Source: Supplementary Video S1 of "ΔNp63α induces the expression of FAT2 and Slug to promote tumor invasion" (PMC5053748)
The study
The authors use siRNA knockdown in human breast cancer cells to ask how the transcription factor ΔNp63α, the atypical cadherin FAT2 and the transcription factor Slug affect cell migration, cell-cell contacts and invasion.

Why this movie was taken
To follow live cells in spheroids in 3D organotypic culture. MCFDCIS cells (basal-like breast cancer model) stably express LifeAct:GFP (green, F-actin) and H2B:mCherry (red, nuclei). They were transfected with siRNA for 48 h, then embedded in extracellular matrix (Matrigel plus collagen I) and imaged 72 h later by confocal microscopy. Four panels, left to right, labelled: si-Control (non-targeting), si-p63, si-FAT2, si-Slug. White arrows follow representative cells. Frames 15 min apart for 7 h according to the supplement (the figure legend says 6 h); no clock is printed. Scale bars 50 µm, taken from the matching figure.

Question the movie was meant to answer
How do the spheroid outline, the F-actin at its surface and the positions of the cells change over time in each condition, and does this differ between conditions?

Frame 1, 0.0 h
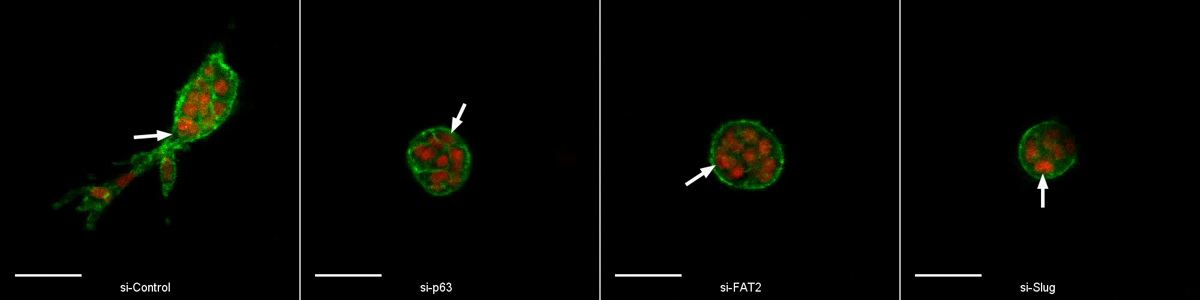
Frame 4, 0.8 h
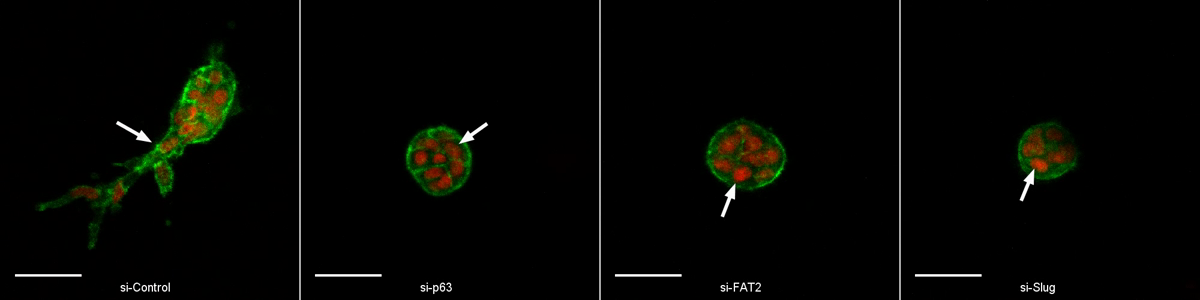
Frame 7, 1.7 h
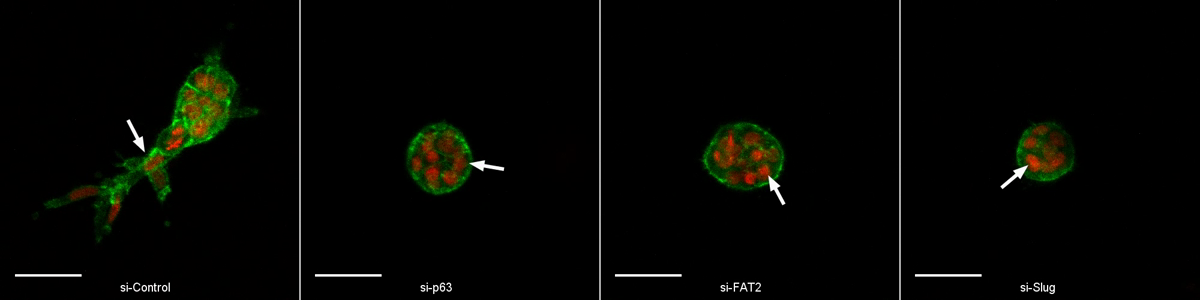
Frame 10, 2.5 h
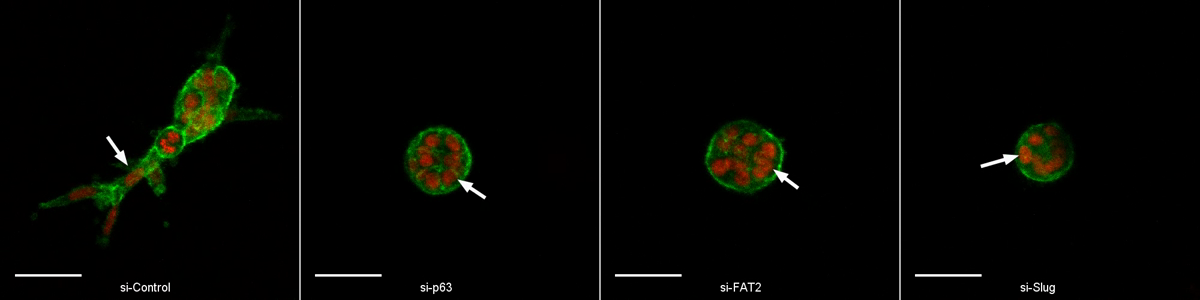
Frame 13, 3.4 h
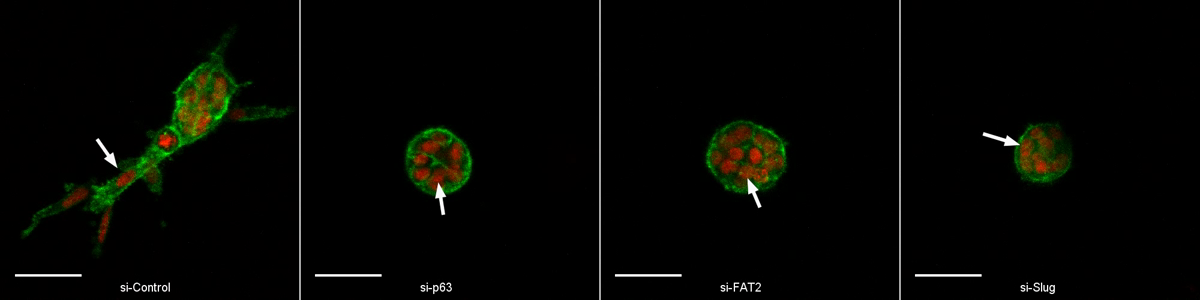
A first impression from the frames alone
Slug-knockdown cluster rotates as a unit in one sense without translating. Seen: the marked cell travels from one side of the rim through about three-quarters of a turn, neighbouring nuclei turn with it, and the cluster centre barely moves. The speed varies, fastest near 4.2-5.0 h. The same nuclei seem to remain in view, so the rotation axis probably lies close to the optical axis. Inference: motility is preserved but directed along the boundary, and the nearby gel surface may help set the axis. Known: confined epithelial cell groups and acini can rotate coherently.

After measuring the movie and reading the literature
Slug-depleted breast cancer cell cluster slowly circulates
In the one filmed ball of breast cancer cells lacking Slug, nearly all visible nuclei circle the same way by about two-thirds of a turn in six hours while gradually reshuffling, and whether losing Slug has anything to do with it cannot be tested here.

No Slug effect can be tested here: one Slug-depleted spheroid is shown, the only control is invading, and there are no 3D data or other movies.

What is seen is solid for that one cluster. Its nuclei move clockwise in 25 of 25 intervals, adding up to about 226-228 degrees in roughly six hours. Shuffled frame order never gave more than 19 same-sign steps in 60 trials. Nuclear tracks agree: 99% of 116 off-centre steps are clockwise, movement is mainly tangential, and one angular rate per frame accounts for 80% of it. The rate rises from about 31 to 58 degrees per hour mid-film and falls back to 33. The last four frames are a still hold.

Several measurements weaken the first reader's wording. The cluster is not a solid body: with rotation subtracted, the nuclear pattern is recognisable for about an hour and largely lost by two. Only two of ten longer tracks last the whole film, one central track runs backwards, and the signal at the marked position halves. Optical flow gives a lower coherence, 0.61. The centre drifts 6 micrometres. Surface actin turns far less than the nuclei, but shading and inconsistent lags prevent a claim.

The comparison inside the movie is mixed. The FAT2-depleted cluster has an anticlockwise bias (22 of 25 steps) and the p63-depleted one a clockwise bias (20 of 25), both beyond shuffled order, but neither is a coherent rotor. The rounded control head shows no net turn. So the clean rotation is in one of three non-invasive clusters. It is also the smallest and slow, which alone might explain the contrast. The suggested role of a gel surface conflicts with the embedded design drawn in Figure 6B.

The authors saw the movement. They call it intraspheroid motility, plot speed for at least 20 spheroids per condition, and their Figure 6B tracks form a partial ring for Slug; Supplementary Figure S5 adds MEK inhibition. They do not name rotation or measure its sense or coherence. Rotation of matrix-embedded mammary spheroids of this size is established (PMC10039078), and DCIS spheroids expressing RAB5A are cited as rotating. My one search on Slug and rotation found nothing.

I read this as ordinary confined circulation, about 75% likely: one new example of known behaviour. Cause, axis and dependence on Slug are untested.

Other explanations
(a) Slug loss specifically causes or stabilises coherent rotation: about 10%. For: the si-Slug cluster is the only clean rotor of the 3 round clusters, and the control head shows none. Against: n = 1; it is the smallest cluster with about 5-8 nuclei in view and slow, so size and trackability may explain the contrast; the control head is open to an invading strand, not a fair comparison; mammary spheroids without Slug knockdown rotate.
(b) Passive turning of the whole body (stage, fluid, gel): about 5%. Against: nuclei rearrange and the rim actin pattern does not turn 228 deg. Panels may be separate fields, so their different senses do not exclude it. No fiducials.
(c) Uncoordinated migration along the rim: about 8%. For: pattern memory lost by 2 h, one central track runs backwards. Against: 99% same-sign steps, 80% of motion on one angular rate.
(d) Aliasing or identity swaps: about 2%. Against: steps are 6-16 deg and lag-2 agrees with lag-1. Swaps can affect the marked cell, not the field measurement. For si-FAT2 lag-2 halves the total (-133 against -280 deg), so its magnitude is not relied on.

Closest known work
Nearest opened: PMC10039078: MCF10A spheroids, radius 15-40 um, in matrix including collagen plus Matrigel, perform stochastic persistent global rotations tracked in 3D. Same: related mammary lineage, size, confinement, one-sense turning. Differs: non-malignant cells, no Slug knockdown, full 3D statistics. Left as new: only that one si-Slug MCFDCIS spheroid does it.
PMC12442610 (opened): MCF10.DCIS.com; its introduction cites RAB5A-expressing spheroids with persistent coherent rotation and enhanced invasiveness. Differs: driven by RAB5A, linked to more invasion, second-hand there.
PMC4686989 (opened): model of coherent angular motion under confinement; lists mammary acini among known cases.
PMC3277511 (Tanner 2012): unavailable; it and Wang 2013 (not tried) are known through reference lists. PMC2373504: unavailable, not relied on. PMC7373425: no match for 'rotat'.
No paper on Slug knockdown and spheroid rotation found in the one search for it.

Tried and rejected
Cumulative angle as proof: rejected, shuffled totals reach 340 deg; replaced by sign constancy against shuffled order. 'All three knockdowns rotate alike': rejected, only si-Slug is coherent; the si-FAT2 arrowed cell moves inward and back in frames 11-17. Automatic tracking of si-FAT2: tracks too short. Rigid body beyond about 1 h: rejected. Automatic re-identification of the marked nucleus: jumps up to 9.6 um, not used. Actin rim speed: lags inconsistent, no claim. Control head: measured, no net turn, but an invading cluster is an unfair control.

